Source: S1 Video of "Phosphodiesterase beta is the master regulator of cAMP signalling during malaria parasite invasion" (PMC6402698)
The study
The authors make a Plasmodium falciparum line (PfPDEβΔcatHA) in which rapamycin triggers DiCre recombinase to cut out the catalytic domain of PDEβ, an enzyme that breaks down cyclic nucleotides. They compare rapamycin-treated with mock-treated (DMSO) parasites growing in human red blood cells.

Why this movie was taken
It is the mock-treated control, with the PDEβ gene intact, for time-lapse comparison of egress (the exit of merozoites, the invasive forms, from the host red cell) with a rapamycin-treated schizont filmed separately. Mature segmented schizonts were purified, placed in a viewing chamber and imaged on a widefield microscope with a 100x oil objective. Single greyscale panel; no fluorescent marker is described. Egress recordings were taken at 5 s per frame for 30 min in total, then cropped and trimmed, so the time of the first frame is unknown. No clock or scale bar is visible in the supplied frames.

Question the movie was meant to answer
Whether, when and how does a mature schizont with intact PDEβ undergo egress, as a baseline for comparison?

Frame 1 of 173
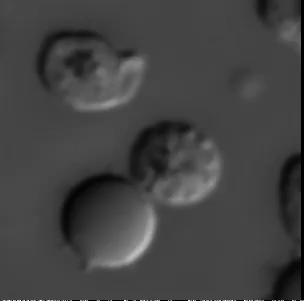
The central schizont is still intact: its lumpy interior, probably tightly packed merozoites, fills the host red cell to a rounded outline, and no merozoite lies free beside it. It touches a smooth, featureless cell, most likely an uninfected erythrocyte. The other infected cell, up and to the side, has a dark central patch that is probably haemozoin, the crystal left from haemoglobin digestion. It also keeps a side lobe that looks like host cytoplasm, so it may be younger or simply differently arranged. Relief contrast reveals optical-path gradients, so neither the vacuole membrane nor the red cell membrane can be resolved separately here.

From other work, merozoites sit inside a parasitophorous vacuole within the red cell. Rising cGMP activates the kinase PKG, which drives calcium release and discharge of the protease SUB1. The vacuole membrane then breaks, the red cell cytoskeleton is cut, and the host membrane ruptures. Phosphodiesterases restrain this pathway by hydrolysing cyclic nucleotides; cAMP signalling through PKA matters mainly for invasion. With PDEβ intact, this control asks when and how a schizont releases its merozoites when that brake is present. The frame cannot show cyclic nucleotide levels or whether PKG is already active.

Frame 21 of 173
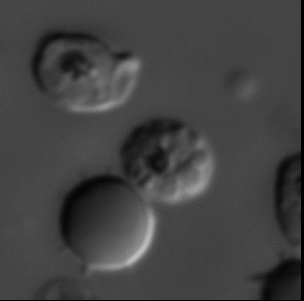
The central schizont has not egressed over about 100 s (if the 5 s interval holds): its host cell stays rounded and sheds no merozoites, so the outer red cell membrane is still holding. Inside, the contents are gradually rearranged. A compact dark body, probably haemozoin in the residual body, becomes distinct near the centre, and furrows sharpen between rounded units that are most likely merozoites.

The touching erythrocyte's rim stays equally sharp throughout, so defocus does not explain this. Either the merozoites are shifting slowly or the schizont, which also moves slightly against the erythrocyte, is rolling a little; the softened first frames add to the contrast. Vacuole rupture therefore cannot be called, and PKG activity remains unseen.

The medium carries other material past: a large granular cell, probably another infected cell, crosses the field, and a merozoite-sized body skims the schizont's edge at about 80–95 s. That body approaches from open medium before it touches, so it is not a released daughter. The neighbouring infected cell keeps its outline and side lobe while its pigment changes shape.

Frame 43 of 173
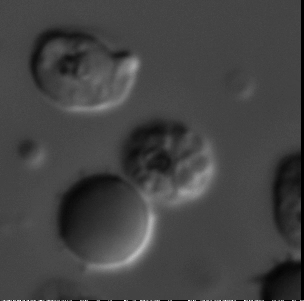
The central schizont is still holding its merozoites after roughly another 110 s, so the host membrane has not ruptured, but its contents are repacking locally. The long furrow beside the haemozoin breaks into shorter ones, and a rounded unit, probably a merozoite, emerges near the contact with the erythrocyte. The haemozoin stays near the centre, and the cell neither swells clearly nor collapses.

Focus softens over the second half of the interval, yet the units away from the erythrocyte keep much of their pattern while those on the contact side change most. Uniform defocus would not do that, so some merozoites have probably shifted, although a slight roll is not excluded. They may be gaining room as the vacuole swells or opens, but vacuole rupture remains unproven.

The neighbouring infected cell's pigment changes shape repeatedly inside a steady outline, probably because haemozoin crystals tumble in a fluid digestive vacuole. Small bodies drifting past could be merozoites from cells outside the view; none is seen leaving this schizont.

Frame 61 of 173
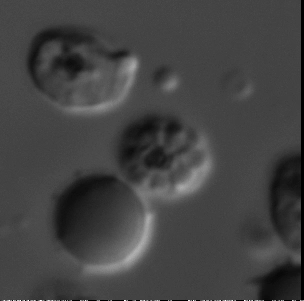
The central schizont is still holding its merozoites about 90 s later, roughly 300 s into the clip at 5 s per frame, and its internal order now looks stable. Rounded units, probably merozoites, sit around the central haemozoin like petals, and mostly the same units and furrows persist throughout. The host cell keeps its rounded outline, without clear swelling or collapse.

In other work, a symmetrical, flower-like schizont often precedes egress by minutes, so this cell may be near release, but the arrangement does not show that the vacuole membrane has opened. Its furrows soften for about 10 s and then sharpen again together with the erythrocyte's rim, so that episode is optical; underneath, the pattern reached at the last note is largely kept.

A small body, about merozoite size, comes to rest between the two infected cells. It enters from the field's edge, passes between the erythrocyte and the neighbouring infected cell and stops there, so it did not come from this schizont, whose edge never opens. The neighbouring cell's pigment keeps shifting within a steady outline, consistent with tumbling haemozoin.

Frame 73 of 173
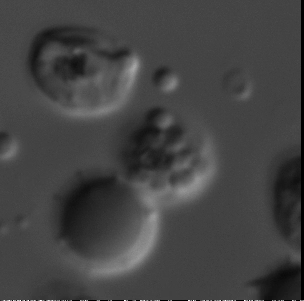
The central schizont still holds its merozoites about 360 s into the clip, and its petal-like order is kept. The units look somewhat grainier in the last 15 s, mainly at the upper edge where a visiting body now overlaps the cell, while the erythrocyte's rim also softens slightly. Elsewhere the same units and furrows persist, so there is no sign here of merozoites loosening or of vacuole rupture.

The round body now against the schizont's upper edge is probably a merozoite from another cell, not the first one out. A faint, out-of-focus body passes below the neighbouring infected cell just before it appears, and it first sits outside the edge, then overlaps it. Another similar body arrives from beyond the view, so egress has probably occurred nearby. The visiting body causes no clear denting of the host cell, so this contact gives no evidence of invasion.

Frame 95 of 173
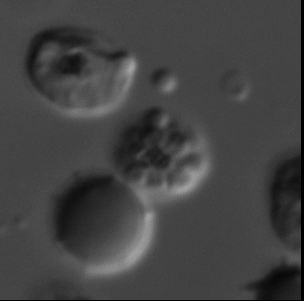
The central schizont still holds its merozoites about 470 s into the clip, but those near its free edge have rearranged. The interior is almost still for over a minute, then changes abruptly within one 5 s step at about 430 s and again at about 450 s, and the new arrangement persists. The units on the free side change most, while those facing the erythrocyte and around the haemozoin largely keep their places. The erythrocyte's rim stays about as soft through both steps, so defocus does not explain them.

Merozoites therefore probably shifted inside the enclosure, although a small roll of the schizont could contribute. In other work, the vacuole membrane ruptured on average about six minutes before release (PMC11731718), so its opening is possible here; the stillness between and after the steps does not show the continued movement expected of fully freed merozoites. The host cell remains rounded, without a clear change in size or a break, so its membrane is still holding.

The presumed visiting merozoite stays against the upper edge throughout, which suggests adhesion, but nothing shows it entering. In other work, free merozoites lose the ability to invade within minutes. The neighbouring infected cell also stays intact, its pigment still shifting within a steady outline.

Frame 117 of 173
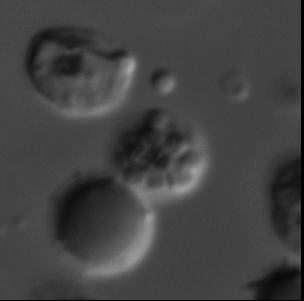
The central schizont still holds its merozoites about 580 s into the clip, and nothing in this interval shows egress advancing. Much the same rounded units keep their neighbours around the central haemozoin, and the host cell neither swells clearly nor breaks. In other work, merozoites become visibly more mobile inside the red cell once the vacuole membrane ruptures. The order kept here therefore suggests that they are still confined, though an early leak in that membrane would be invisible. The furrows soften and return along with the erythrocyte's rim, so defocus explains most of the apparent change.

A merozoite-sized body appears briefly in the medium beside the schizont and is gone from that spot about 20 s later. The schizont's edge is unbroken before and after, so the body probably drifted in from another cell. The attached visitor stays at the upper edge without evident entry, and the neighbouring infected cell remains intact while its pigment keeps shifting.

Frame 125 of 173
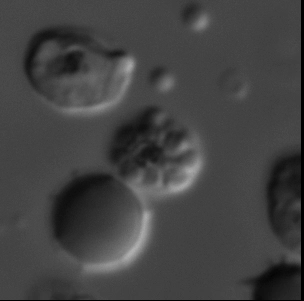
The central schizont still holds its merozoites about 620 s into the clip, so intact PDEβ has not yet been followed by egress in this cell. Over these 40 s the host cell neither swells clearly nor collapses. The same rounded units keep their places around the haemozoin, with no sign of the freer merozoite movement expected after vacuole rupture. The furrows sharpen as the smooth erythrocyte's rim narrows, so better focus explains most of the crisper look, although slight shifting of merozoites near the free edge cannot be excluded.

Another merozoite-sized body comes to rest beyond the neighbouring infected cell within about 15 s. The schizont's edge stays unbroken, so this body probably settled from the medium after egress elsewhere. The visitor at the schizont's upper edge remains without evident entry. The neighbouring cell's pigment changes outline again while the cell stays intact, consistent with continued haemozoin tumbling.

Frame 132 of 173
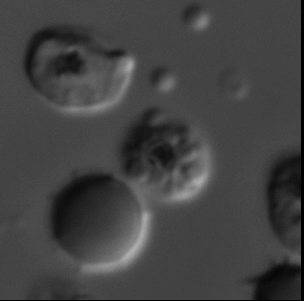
The central schizont still holds its merozoites about 655 s into the clip, but it has now moved and changed inside within about 15 s, after holding steady until then. It slides a short way along the smooth erythrocyte without clearly separating from it. Meanwhile the haemozoin becomes a compact body within a paler surround, and the petal-like units blur into a less regular pattern over two consecutive 5 s steps.

The erythrocyte's rim and the neighbouring infected cell stay about as sharp, so this is not simple defocus. The units on the free side keep most of their pattern while those facing the erythrocyte change most. A roll of the whole schizont as it slides could do this; so could merozoites and residual body shifting locally inside the red cell. Vacuole rupture would allow such shifting, and in other work it precedes release by minutes on average (PMC11731718). The changed look of the visiting merozoite does not decide between them, because the schizont is sliding beneath it. Sustained independent merozoite movement would favour rupture; a newly stable arrangement would favour a roll. No clear swelling or break in the host cell is visible.

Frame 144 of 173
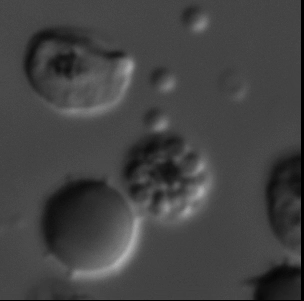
The central schizont still encloses its merozoites about 715 s into the clip, but it has probably entered a late pre-egress state. Its pattern changes gradually until the last 10 s, when it shifts and its smooth margin becomes scalloped, with distinct merozoites ringing the central haemozoin. The erythrocyte's rim stays fairly sharp, so defocus alone is unlikely. Vacuole rupture would free the merozoites, and a weakened host membrane closing around them could then give the lobed edge. In other work, such a change comes shortly before final rupture. A roll bringing a new face into view remains possible, and the regular ring does not itself show free merozoite movement.

The touching erythrocyte shifts in the same step while the neighbouring infected cell holds its place, so the disturbance is local, perhaps a push from the schizont. The schizont slides out from under the visiting merozoite, which barely moves. This corrects my reading of firm adhesion: the visitor is probably held by the chamber surface, and it is not a released daughter.

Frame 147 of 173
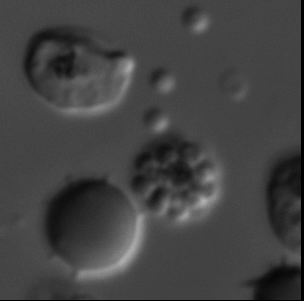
The central schizont still holds its merozoites about 730 s into the clip, but they now look like separate bodies, consistent with loosening before egress. Over 15 s, gaps widen in the ring around the haemozoin and the edge stays scalloped. Many units keep their neighbours, although an elongated one near the erythrocyte tilts and others round up.

The interior now changes more in each 5 s step than in its quiet stretches, even after allowing for the cell's own shift and in-plane rotation, while the erythrocyte's rim stays equally sharp. The merozoites have therefore probably become more mobile, as reported after vacuole rupture in other work (PMC6030552), although the preserved ring shows no vigorous movement and a small out-of-plane roll remains possible. The host cell neither swells clearly nor opens.

The schizont moves away from the erythrocyte mainly in the first 5 s, and the erythrocyte then follows in the same direction. They are probably stuck together, so a pull or shared drift now explains this better than the push I suggested. The visiting merozoite and neighbouring infected cell hardly move, which argues against a stage shift.

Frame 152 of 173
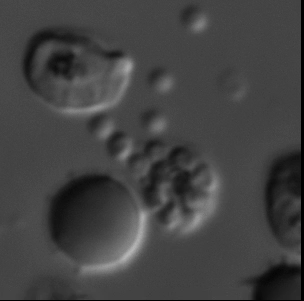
The central schizont has begun egress: its red cell membrane has opened locally, and merozoites are leaving through that side near the touching erythrocyte. A merozoite bulges slightly from the margin, protrudes clearly about 745 s into the clip, and within 10 s two lie outside in a file reaching toward the neighbouring infected cell, with more crowding behind them. The visiting merozoite stays put, so these are daughters rather than drifters.

The file suggests a narrow opening, and the opposite edge stays rounded, so the host membrane probably still encloses the rest. In other work, a pore opens in the red cell membrane and its recoil and outward curling drive merozoites out; such recoil is likely here, but the membrane itself is not resolved. Most remaining merozoites still ring the haemozoin.

This supports the earlier scalloping and loosening as pre-egress changes, although vacuole rupture was never directly seen. It also shows that intact PDEβ permits egress, without revealing cGMP or PKG activity.

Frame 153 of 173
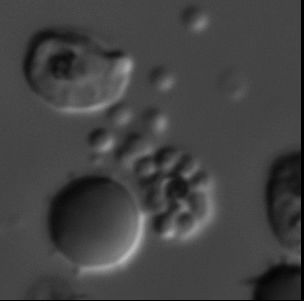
The schizont is still emptying through the same side, and its merozoites now scatter instead of leaving in a neat file. Within 5 s (about 760 s into the clip), two distinct daughters lie apart between the erythrocyte and the neighbouring infected cell. A blurred, elongated body or pair follows at the exit, probably moving or out of focus, so at least three are outside or leaving. Individual identities cannot be traced across this step.

Inside, merozoites nearest the opening round up and separate, while the haemozoin stays behind, probably held in the residual body. The far edge remains smooth and curved, which suggests that host membrane still cups the rest. The remaining mass shifts slightly away from the exit, as recoil might cause, though a roll could look similar.

In other work, swelling first expels only one or two merozoites and rapid deformation of the red cell membrane then releases the rest (PMC3117855). The few early leavers here fit such a first phase, and a restricted opening or merozoites still clinging together could prolong it.

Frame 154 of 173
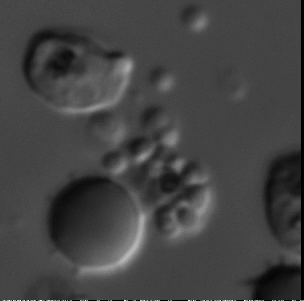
The schizont is now emptying in earnest: about 765 s into the clip, the ring of merozoites has broken on the side facing the exit. The space between the haemozoin and the erythrocyte, packed 5 s earlier, is nearly featureless, so merozoites there have probably left or moved out of focus. Outside, at least three bodies form a loose cluster, one now against the erythrocyte, and a blurred one lies below the neighbouring infected cell. Individual merozoites cannot be traced across this step, and the earlier visitor can no longer be told apart from the crowd with confidence.

The haemozoin stays behind but shifts slightly toward the exit, as expected if the residual body lost its surrounding packing. The remaining merozoites lie beyond it, still bounded by a rounded far edge, probably host membrane. A recoiling membrane could help expel them, although none is resolved. Contact with the erythrocyte shows no denting or entry, so it is not evidence of invasion.

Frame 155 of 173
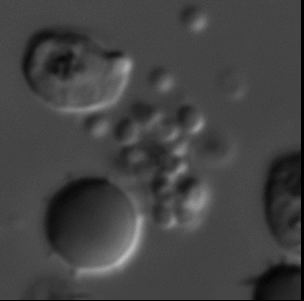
Egress is now in its most expulsive phase so far: within 5 s (about 770 s into the clip) the single-file exit becomes a broad spray. At least six merozoite-sized bodies fan out between the erythrocyte and the neighbouring infected cell, and a blurred one on the schizont's free side is probably out of the focal plane. The remaining mass has shrunk, and the smooth curve of its far edge has broken into a short, less regular margin. The host membrane has therefore probably opened more widely or collapsed around the last merozoites, although neither the membrane nor its recoil is resolved.

The compact haemozoin is no longer recognisable where it lay 5 s ago. The residual body has probably shifted, perhaps outward with the merozoites, or left focus, so my earlier statement that it stays behind may not hold. The erythrocyte moves slightly away from the remnant while the neighbouring infected cell stays put, consistent with a local push or loss of a tether.

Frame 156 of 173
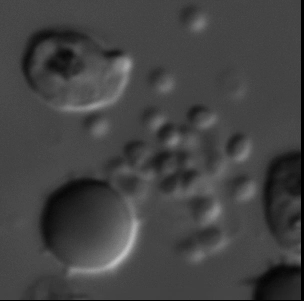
Egress from the central schizont is now essentially complete: about 775 s into the clip, the last compact group has come apart and no bounded host cell remains. Roughly a dozen or more merozoite-sized bodies spread in several directions, including the free side that had still been enclosed. The host membrane has therefore probably opened fully or collapsed, although no membrane remnant is resolved. Full dispersal comes about 30 s after the first merozoite protruded, with most of it in the last 10 s.

Three bodies already resting near the neighbouring infected cell hardly move, which argues against bulk flow. A local push, perhaps from membrane recoil and released crowding, is more likely. Several merozoites remain clumped at the centre, possibly around the residual body, but the haemozoin is not identifiable.

The erythrocyte shifts further away, and blurred bodies overlap its near edge without denting it, so invasion is not shown. The neighbouring infected cell stays intact.

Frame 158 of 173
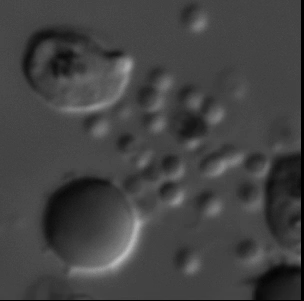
With egress over, the merozoites are now separating into individual free cells. By about 785 s into the clip, the central clump has loosened into mostly distinct rounded bodies, and a blurred pair on the far side has resolved into two, one of which then barely moves. A compact dark body reappears among them, probably the haemozoin-bearing residual body. It refocuses beside the former clump where there was only a dark smear 10 s earlier, then drifts toward the neighbouring infected cell. This corrects my suggestion that the clump surrounded it, and suggests it is no longer held in place by an intact host cell.

The spread is now probably driven mainly by Brownian motion and residual push, since bodies this small can diffuse a micrometre or two in 5 s; active gliding cannot be excluded. Bodies already resting near the neighbouring cell still stay put. Some merozoites now lie close to the erythrocyte and to a granular cell at the field's edge, probably another infected cell, but none of these cells is clearly dented or entered. The neighbouring infected cell remains intact, as does the visible part of the granular one.

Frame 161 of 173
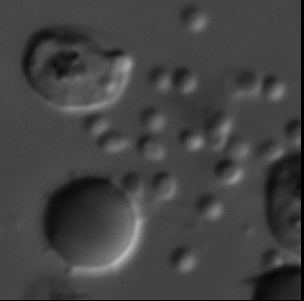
The freed merozoites are now dispersing as independent cells, and the push of egress seems spent. By about 800 s into the clip the central clump has thinned to mostly single bodies with clear medium between them. Some change position markedly within each 5 s, while several outlying merozoites and the touching erythrocyte hardly move. That mixture argues against bulk flow and fits Brownian motion of free merozoites alongside others held at the chamber surface, though identities cannot be traced in the crowd and gliding cannot be excluded.

The dark residual body stays nearly in place for 5 s, then disappears, leaving at most a faint shadow. It probably moved out of focus rather than dissolving, since haemozoin is a stable crystal.

One merozoite stays at the erythrocyte's rim, and another reaches a spiky-edged cell at the field's border and remains about 10 s. That cell carried its spicules long before egress, so contact did not cause them. These contacts could be early attachment, but neither cell shows the denting or entry expected of invasion. A small body overlaps the side lobe of the neighbouring infected cell at the end, without altering its outline, and that cell remains intact.

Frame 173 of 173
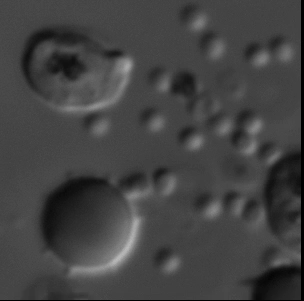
The freed merozoites keep mixing through the medium as separate cells, and the clip ends about 860 s in with egress complete and no invasion visible. Several stay nearly fixed, probably held at the chamber surface, while others shift or pass through focus. This supports Brownian motion with patchy adhesion over bulk flow.

The dark residual body returns, so it had left focus rather than dissolved. It wanders widely, passes the neighbouring infected cell's tip and ends beside a stationary merozoite. It stays compact, as expected of packed haemozoin crystals, and is clearly no longer caged by a host cell.

One merozoite remains at the erythrocyte's rim throughout and a second joins it near the end, without clear denting or entry; another stays against the spiky cell at the field's border for about 70 s. This may be weak attachment or chance contact. The neighbouring infected cell remains intact, so egress is not synchronous here.

With PDEβ intact, this schizont released about twenty merozoites roughly 745–775 s into the clip, although visitors blur that count. The unknown starting stage prevents measuring its true delay.

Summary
A mature *P. falciparum* schizont holds its merozoites inside two enclosures, the parasitophorous vacuole and the red cell. In other work, cGMP activates PKG, leading to SUB1 release, vacuole rupture and then host membrane rupture; phosphodiesterases restrain cyclic nucleotide signalling, and PDEβ is described as a master down-regulator of the cAMP-dependent kinase PKA used in invasion (PMC8183823). None of these molecules is visible here.

At 5 s per frame, the central schizont stayed closed for about 745 s, its merozoites ringing the haemozoin. Its interior changed slowly at first, partly through focus or rolling, then abruptly near the free edge in two 5 s steps at about 430 and 450 s that focus does not explain. Another shift came by about 655 s, then a scalloped margin and more distinct, more mobile merozoites at about 710–730 s, consistent with an opened vacuole and a weakening host cell. The first merozoite protruded at about 745 s, others followed in a file, and a broad spray at 770 s led to dispersal by 775 s. Roughly twenty merozoites, with a few visitors blurring the count, then spread as separate cells. The compact residual body drifted free, and no invasion was visible by 860 s.

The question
Yes: this mock-treated schizont egressed, starting at about 745 s (frame 150) and finishing by about 775 s (frame 156). Frame 144 shows the probable pre-egress state, frame 152 the local exit, frames 153–155 the widening release, and frames 156–173 dispersal.

The answer is clear for whether egress happened and for its visible course. It is partial for timing and mechanism: the first frame's time and the schizont's exact maturity are unknown, and neither membrane was resolved. The neighbouring infected cell stayed intact throughout, so one event cannot define normal timing. The companion rapamycin-treated schizont also releases and disperses its merozoites, but one cell per condition with unknown starting stages cannot show whether losing PDEβ changes the timing.

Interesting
1. Merozoites left in a file before a broad spray, taking about 30 s. Other work describes one or two merozoites expelled first and the rest released by rapid membrane deformation (PMC3117855). The companion rapamycin-treated schizont also takes about 15–20 s if filmed at the same interval. A small first pore or merozoites still clinging together could explain the slow start. I am sure of the sequence but unsure of the cause. High-speed imaging with labelled red cell membrane would test it.

2. When the vacuole opened is unresolved. Merozoites shifted abruptly about 300 s before the first protrusion, and the scalloped margin and greater movement came about 30–40 s before it. One study found vacuole rupture on average about six minutes before release (PMC11731718), another saw rupture follow rounding within seconds (PMC10325081), so either change could mark it; confidence in each is low to moderate because a roll could contribute. A vacuole-lumen reporter plus a red cell membrane dye would time both steps; the protease inhibitor E64 blocks host membrane rupture but allows vacuole rupture (PMC10325081).

3. Merozoites lingered at the erythrocyte's rim for more than a minute without visible denting or entry. Weak attachment, lost competence, an unreceptive cell or chance contact are all possible; confidence in any one is low. Longer, faster imaging of many contacts with fresh erythrocytes, with and without invasion blockers such as heparin, would separate these.

